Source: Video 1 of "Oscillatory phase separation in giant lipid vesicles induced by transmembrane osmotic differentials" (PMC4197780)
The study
The authors make giant unilamellar vesicles (GUVs, closed synthetic lipid membranes about 5–50 µm across, no living cells) from lipid mixtures, and film how the membrane responds when the solute concentration inside and outside differs.

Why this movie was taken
It is the reference condition with no osmotic gradient: 50 vol% glycerol both inside and outside the vesicle. The membrane is POPC, sphingomyelin and cholesterol (1:1:1) with 0.5 mol% of the fluorescent lipid Rho-DPPE, which labels the membrane and prefers the liquid-disordered lipid phase. Single panel, time-lapse fluorescence at 25°C, false colour (caption says magenta; in the frames brighter signal runs from purple to orange). A large vesicle is in view; a smaller round object near the top in the first frame is not identified. 299 frames; frame interval not stated, no clock printed, but stills the paper takes from this movie span at least 27 s. Scale bar 10 µm.

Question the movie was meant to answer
How do the outline of the vesicle and the distribution of the dye behave over time when there is no osmotic difference across the membrane?

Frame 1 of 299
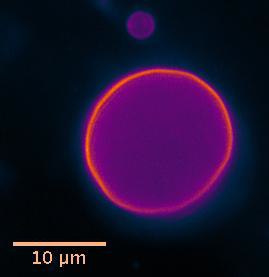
This vesicle is a closed lipid bilayer about 16 µm across, with no cytoskeleton, proteins or pumps, so its shape depends only on membrane area, enclosed volume, bending stiffness and tension. Water crosses the bilayer readily and glycerol much more slowly. Unequal solute would therefore drive water across, swelling and tensing the vesicle or shrinking and slackening it. Here 50 vol% glycerol on both sides removes that drive, and the movie asks what the membrane does when left near osmotic balance.

The membrane appears slack. Its outline departs from a circle, with flatter stretches joined by gentle bends, which a tense membrane would pull round. This suggests more area than a sphere of this volume needs, leaving room for thermal undulations, though one frame cannot show whether the shape fluctuates. The round, dye-bearing body above it, just under 3 µm across, is probably a smaller vesicle.

Rho-DPPE forms an unbroken rim with no sharply bounded dark patches, so no large liquid-ordered domains excluding the dye are resolved. In other work, nanodomains about 10 nm across were found in sphingomyelin and cholesterol mixtures with a different unsaturated lipid, DOPC (PMC5511215), so uniform dye does not prove uniform mixing here. The dimmer lower-right rim fades gradually and is probably a focus effect. The signal inside likely comes from out-of-focus membrane, since the dye is a lipid.

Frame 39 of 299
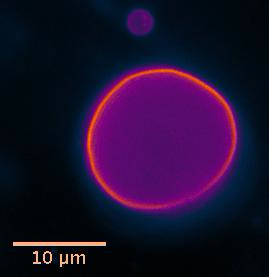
The slack membrane is undulating, which settles what one frame could not: its departures from a circle are transient. The bend on the lower right softens, sharpens again and has smoothed out by now, the flat stretch on the lower left rounds up, and the upper right flattens. Bends form and relax without one direction, as expected for thermal fluctuations of a bilayer with spare area, since bending costs only modest energy at low tension. The viscous glycerol probably slows the broad undulations enough to follow, though drift or stray flow could contribute.

The vesicle stays about 16 µm across, so no net swelling or shrinkage is detectable, consistent with little osmotic water flow, though one optical section cannot give volume precisely.

Rho-DPPE stays continuous while the outline changes, with no resolvable domains. The dim rim sector stays on the lower right as the bends reshape, which favours a focus or membrane-tilt effect over a drifting lipid domain.

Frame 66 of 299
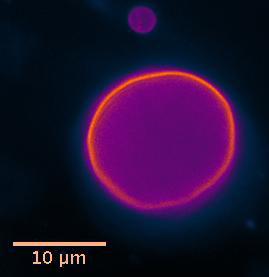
The slack membrane keeps exchanging one shape for another, and a single stretch now shows a full cycle. The flat upper-right flank first straightens further, then rounds out, flattens slightly again and ends convex. The lower right dips distinctly inward for about one frame near frame 49, springs back, and ends close to straight or barely inward, while the upper left flattens. A tense vesicle would suppress that inward bend, so spare area is available. Reversal at the same site fits thermal bending better than steady flow or progressive deflation.

The cross-section becomes slightly shorter from top to bottom with almost unchanged width, losing about 3% of its area. This probably reflects membrane bulging out of the optical plane, or a small focus shift, rather than water loss, since slackness shows no clear increase.

Rho-DPPE still forms a continuous rim. The dim, broadened sector now extends to the lower left, so it is less fixed than I noted earlier. At the same time the small neighbouring vesicle brightens and gains a distinct rim. Two separate membranes changing together point to a change of focal level, more than to a lipid domain, though compositional changes too small to resolve remain possible.

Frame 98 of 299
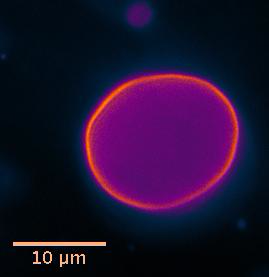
The slack membrane keeps fluctuating over long and short length scales. The upper-right flank flattens, bends at a distinct shoulder, straightens again and then rounds out, while a shoulder on the lower right appears and disappears. The earlier flattening at the lower right has eased, but the upper left is flat again. By the end the local bends have mostly merged into a broader oval, slightly wider and shorter than before. Thermal bending probably explains this: short bends cost more bending energy and displace less viscous fluid, so they should relax faster than whole-vesicle elongation. The outline so far behaves that way, because short bends are forgotten within two or three frames whereas the elongation stays correlated for more than ten.

The small neighbouring vesicle shifts only about half a micrometre outward while losing its crisp rim, so it is mainly leaving focus. Any flow here is slow and could not easily produce the reversals. A wider, shorter section suggests redistributed volume, without clear net swelling or shrinkage.

Rho-DPPE remains continuous, and the lower-left rim becomes sharper and brighter again. That recovery strengthens the focus or membrane-tilt explanation; no domains are resolved even at the bends.

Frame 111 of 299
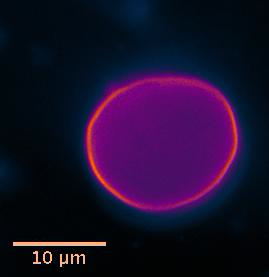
The slack membrane is bending locally again, so the smooth oval was only a passing state. The activity is now concentrated at the upper left: the flat stretch there rounds out, a shoulder forms just above it, smooths away, returns with a short facet, softens, and finally gives way to a longer flat flank meeting the left side at a blunt corner. The right side also ends more pointed. These bends come and go within a few frames while the oval persists, supporting my earlier point that short undulations relax faster than whole-vesicle elongation.

The section shrinks by only a few percent. The upper rim also dims and broadens steadily, and over the same frames the small neighbouring vesicle blurs to a faint haze almost in place. Both have probably moved to a different level relative to the focal plane, which then cuts the vesicle off its widest section. Water loss is possible but not needed.

Rho-DPPE stays continuous with gradual transitions. Its dimmest sector is now at the top, which fits defocus, with some membrane tilt, better than a fixed lipid domain. The slight overall dimming could include bleaching, but the neighbour's blur shows that focus contributes.

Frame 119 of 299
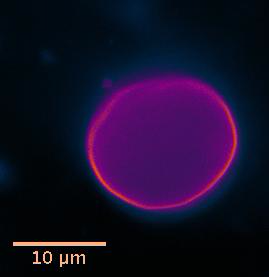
The slack membrane keeps bending at the upper left. The flat flank and blunt corner round out, flatten again, round once more, then end straight, perhaps barely inward where the rim is too soft to be sure. That repeated reversal fits thermal undulation and shows that spare area is still available, since tension would pull the flank round. The section loses roughly 4% of its area, mostly along its blurred upper edge. The small neighbour is still out of focus, so the plane probably cuts the vesicle farther from its widest level; one section cannot rule out a little deflation.

Rho-DPPE dims and broadens from the top down the upper-left flank, while the lower-right rim stays thin and distinct. A focal shift across a non-spherical vesicle would do this, because the membrane stands upright on one side and leans on the other; a domain excluding dye should have a sharper edge.

A small dye-bearing object, initially a faint smudge beside the upper-left rim, becomes distinct just outside it. It is probably a tiny vesicle or lipid aggregate moving into focus; no budding or connecting neck is resolved.

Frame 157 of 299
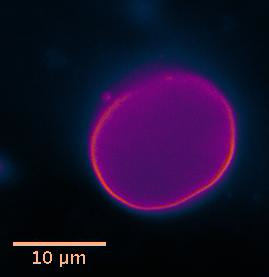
The slack membrane now flattens on two opposite sides, and its broad elongation leans more steeply. At the upper left, the flank rounds out, gives way to a straight stretch meeting the left side at a blunt corner, softens, sharpens again and finally rounds. The lower right flattens, rounds out, then ends as a long straight stretch. The oval becomes slightly narrower and taller as its long axis, already tilted toward the upper right, turns upward by roughly ten degrees. Fluid and spare area are probably redistributing within a nearly fixed volume; sustained deflation would not restore rounded stretches like this.

Rho-DPPE becomes sharper along the upper-left flank while the top stays dim and diffuse, again favouring focus or local membrane tilt over a fixed domain. A faint bright spot at the top in the current frame is too small to call a domain.

The small dye-bearing object moves about 1.5 µm downward along the upper-left rim, most of it in the first several frames, and then stays within about half a micrometre as that flank reshapes. It may be tethered or loosely adherent, though no connection is resolved.

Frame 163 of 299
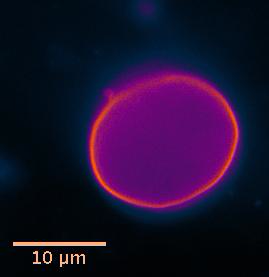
The slack membrane is relaxing its straight lower-right stretch and leaning back toward a broader oval. That stretch rounds out within a frame or so, then straightens again, pulling the bottom into a blunter point, before ending gently convex. The upper-left flank straightens below the small object. Meanwhile the section becomes about 0.3 µm wider and slightly shorter, partly reversing the recent change in elongation. This again fits thermal shape fluctuations at nearly constant volume, with no sign of sustained swelling or deflation.

Rho-DPPE brightens around the rim and over the interior, and the dim top recovers a recognisable, though still broad, rim. The out-of-focus neighbouring vesicle brightens again in the same frames, so the focal level has probably shifted back part of the way; bleaching therefore cannot explain much of the earlier dimming. The faint bright spot at the top persists for several frames until the brightening rim hides it. No dark domains are resolved.

The small dye-bearing object now appears to touch the upper-left membrane through a faint bridge, strengthening the case for adhesion or a tether, but overlapping blur could mimic that link.

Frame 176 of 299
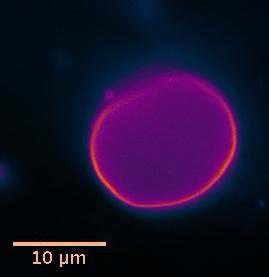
The slack membrane is drawing its upper-left flank inward again while bulging elsewhere, the exchange expected when bending redistributes a nearly fixed volume. That flank flattens, then becomes a shallow hollow. The lower right straightens and rounds more than once before ending convex, and the lower left straightens, rounds and straightens again, leaving a blunt corner at the bottom. The section stays close to 16 µm wide, so these reversals show spare area persisting without detectable net swelling or deflation.

The small dye-bearing object seems linked to the rim at first, but a gap then opens, mainly because the membrane recedes while the object barely moves. This weakens my case for close adhesion; a thin, unresolved tether remains possible.

Rho-DPPE dims and broadens along the retreating flank and top while the lower rim stays thin and bright. The neighbouring vesicle fades in the same few frames, so the focal level has probably shifted again, and part of the apparent retreat may come from viewing a different level of a leaning flank. The gradual edges give no sign of a dye-excluding domain.

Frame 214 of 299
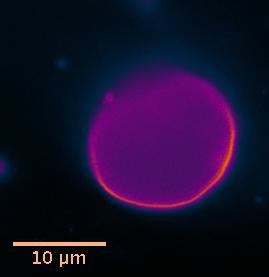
The slack membrane first deepens its upper-left hollow into a distinct inward dent, roughly 0.5 µm deep around frames 179–185 and the strongest inward bend so far, while the lower right also straightens. It then loses that shape as the upper-left edge becomes broadly convex. Focus alone could not create the dent, because any section through a convex vesicle is convex. The dent may have relaxed or moved out of the optical section, because the rim there is too diffuse to follow. Bending continues where the rim is sharp: the bottom narrows to a blunt point between straightened flanks, flattens with a corner at the lower left, then rounds while the lower right flattens again. The width stays near 16 µm, so spare area persists without detectable net swelling or deflation.

Rho-DPPE now forms a broad, dim rim from the top down the left side, but a thin, bright one at the lower right. Membrane tilt on the upper-left side, together with a focus shift, explains this better than a growing domain.

The small object fades, then returns with a hint of a ring-like profile, which weakly favours a tiny vesicle over an aggregate. The gap beside it closes mainly because the membrane returns outward, so adhesion remains unproven.

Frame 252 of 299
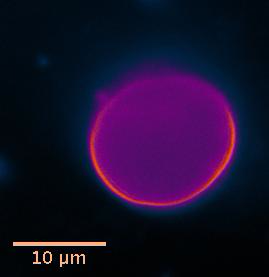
The slack membrane passes through another round of bends and ends as a smoother oval. The upper-left flank straightens and draws in beside the small object while the upper right becomes more pointed, then fills out, straightens again to leave a blunt corner on the left side, and finally becomes gently convex. The bottom flattens and re-rounds, and the lower right alternates between straight and convex. The width stays near 16 µm, so the smoother outline is probably another passing state, as before, not tension from swelling.

Rho-DPPE sharpens into a thin, bright rim along the left side, where it was broad and dim. That recovery supports my reading of tilt or focus over a dye-poor domain. The top remains diffuse, with a faint haze beyond its edge, probably membrane bulging outside the optical section.

The small object stays beside the upper-left flank through these reversals while a faint speck farther out shifts away. This modestly favours a tether or weak adhesion, though no connection is resolved.

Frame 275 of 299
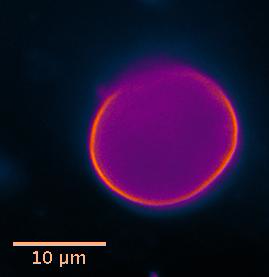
The slack membrane quickly leaves its smooth oval, confirming that this was a passing state rather than tension from swelling. Its lower-right flank straightens, rounds out, then flattens again. Around frame 264 the left side flattens almost completely, meeting the lower left at a blunt corner, and then rounds out within several frames. The upper-left shoulder ends as a long flat stretch between the small object and the top. The width stays near 16 µm, so thermal bending with persistent spare area remains the best explanation, without detectable net water flow.

Rho-DPPE first dims and broadens along the left side, then returns there as a thin, bright rim, and the upper right also sharpens. This reversal fits membrane tilting out of and back into the optical section, perhaps with a small focus shift. At the flattened upper left, a faint rim lies inside a wide haze, suggesting that membrane above or below the section bulges farther out. No dye-excluding domain is resolved.

The small object stays beside the rim but fades as the adjacent membrane sharpens, so the two probably lie at different depths and their contact remains unproven.

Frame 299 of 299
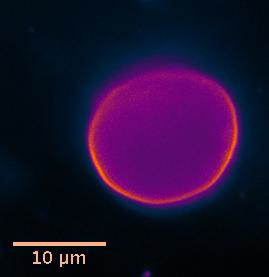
The slack membrane is still fluctuating at the end of the movie. Its lower-right flank draws almost perfectly straight by frame 283, with any inward bend too small to resolve, then bulges within a few frames and ends in a blunt corner, while the flat upper-left shoulder fills out. Flattening and bulging at the same site again fit thermal bending that shifts fluid within a nearly fixed volume. The width is still about 16 µm, and the late flat stretch shows that spare area has not been lost to swelling.

Rho-DPPE broadens again along the upper left but stays continuous, and no domain with a sharp edge appears. Its signal over the interior ends no dimmer than it began, so bleaching has been slight. Over the whole recording, this near-balanced vesicle therefore shows reversible shape changes without detectable net swelling, deflation or resolvable lipid separation. Domains below optical resolution remain possible, as do small volume changes that one section would miss.

The small object reappears faintly, then is lost as the upper-left membrane moves outward. Defocus or overlap could hide it, so its attachment remains unresolved.

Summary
The vesicle is a closed lipid bilayer without cytoskeleton or pumps. Membrane area, enclosed volume, bending stiffness and tension set its shape, and matched glycerol removes the main drive for water flow. No clock is printed, so I give frames; stills in the paper span at least 27 s.

The membrane stays slack throughout. Flat stretches and gentle bends in frame 1 come and go by frame 39, merge into a sideways oval by frame 98, and give way to flattened opposite flanks in frame 157. The lower right dips inward for about a frame near frame 49, and the upper left sinks into a dent roughly 0.5 µm deep around frames 179–185; other stretches, as near frame 283, only become straight. The outline ends as a rounded oval. While the rim is sharp all round (frames 1–98), short bends are forgotten within two or three frames but the elongation persists for more than ten, as expected for thermal bending against a viscous fluid. Width stays near 16 µm.

Rho-DPPE remains in the rim without resolvable domains. From about frame 100, the top and upper left often look broad and dim, then partly recover. A small neighbouring vesicle blurs and partly returns at the same times, so changes of focal level explain much of this, with local membrane tilt.

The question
The movie answers the question clearly for the visible outline and only partly for the dye. Without an osmotic difference, the outline fluctuates reversibly around a nearly constant size: compare frames 1, 98, 157 and 299. The section is about 6% smaller in area at the end, but cutting a vesicle this size about 2 µm from its widest level would do the same, so this is not evidence of water loss. No progressive swelling, collapse or repeated size cycle appears.

Rho-DPPE stays broadly continuous, with no sharp-edged dark domains. Frames 1 and 98 show this best; at the top in frames 157 and 214 the rim is too diffuse to judge. The paper's hypotonic movie with the same membrane and enclosed glycerol (Video 7) is a useful contrast: its vesicles are much closer to circular, and bright patches break up the rim and disperse about every 45 s. Patches like those would be obvious here. However, if this movie lasts little more than 27 s, it may not span one such cycle. In other work, a vesicle of nearly the same mixture also looked uniform before swelling tension made domains visible (PMC10859933). Domains below optical resolution remain possible, and one vesicle cannot establish how general the behaviour is.

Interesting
1. The vesicle retains spare area throughout, as the dent near frame 182 and the late straight flanks show. It may have formed with excess membrane or lost a little water before filming. I am confident about the slackness, not its origin. Flicker analysis with a known frame interval could estimate tension and bending stiffness; micropipette aspiration could measure excess area.

2. The long axis leans toward the upper right in every frame compared, from the first to the last, and flattening recurs on the upper-left and lower-right flanks. The fluctuations therefore ride on a lasting elongation. This could be the rest shape of a vesicle with excess area, or a bias from flow or a nearby contact. I am fairly confident of the lean, not of its cause. Mode-by-mode correlation in many vesicles, with fast three-dimensional imaging and tracer beads, would separate these.

3. A small dye-bearing object lingers beside the upper-left membrane from about frame 119 and, after an initial shift, stays within a span of about 1.5 µm until about frame 271, while a free speck farther out wanders more. It could be a tethered or adherent tiny vesicle, but no connection is firmly resolved. My confidence is low. Higher-resolution three-dimensional imaging, photobleaching the object to test lipid exchange, or pulling it with optical tweezers could test attachment.

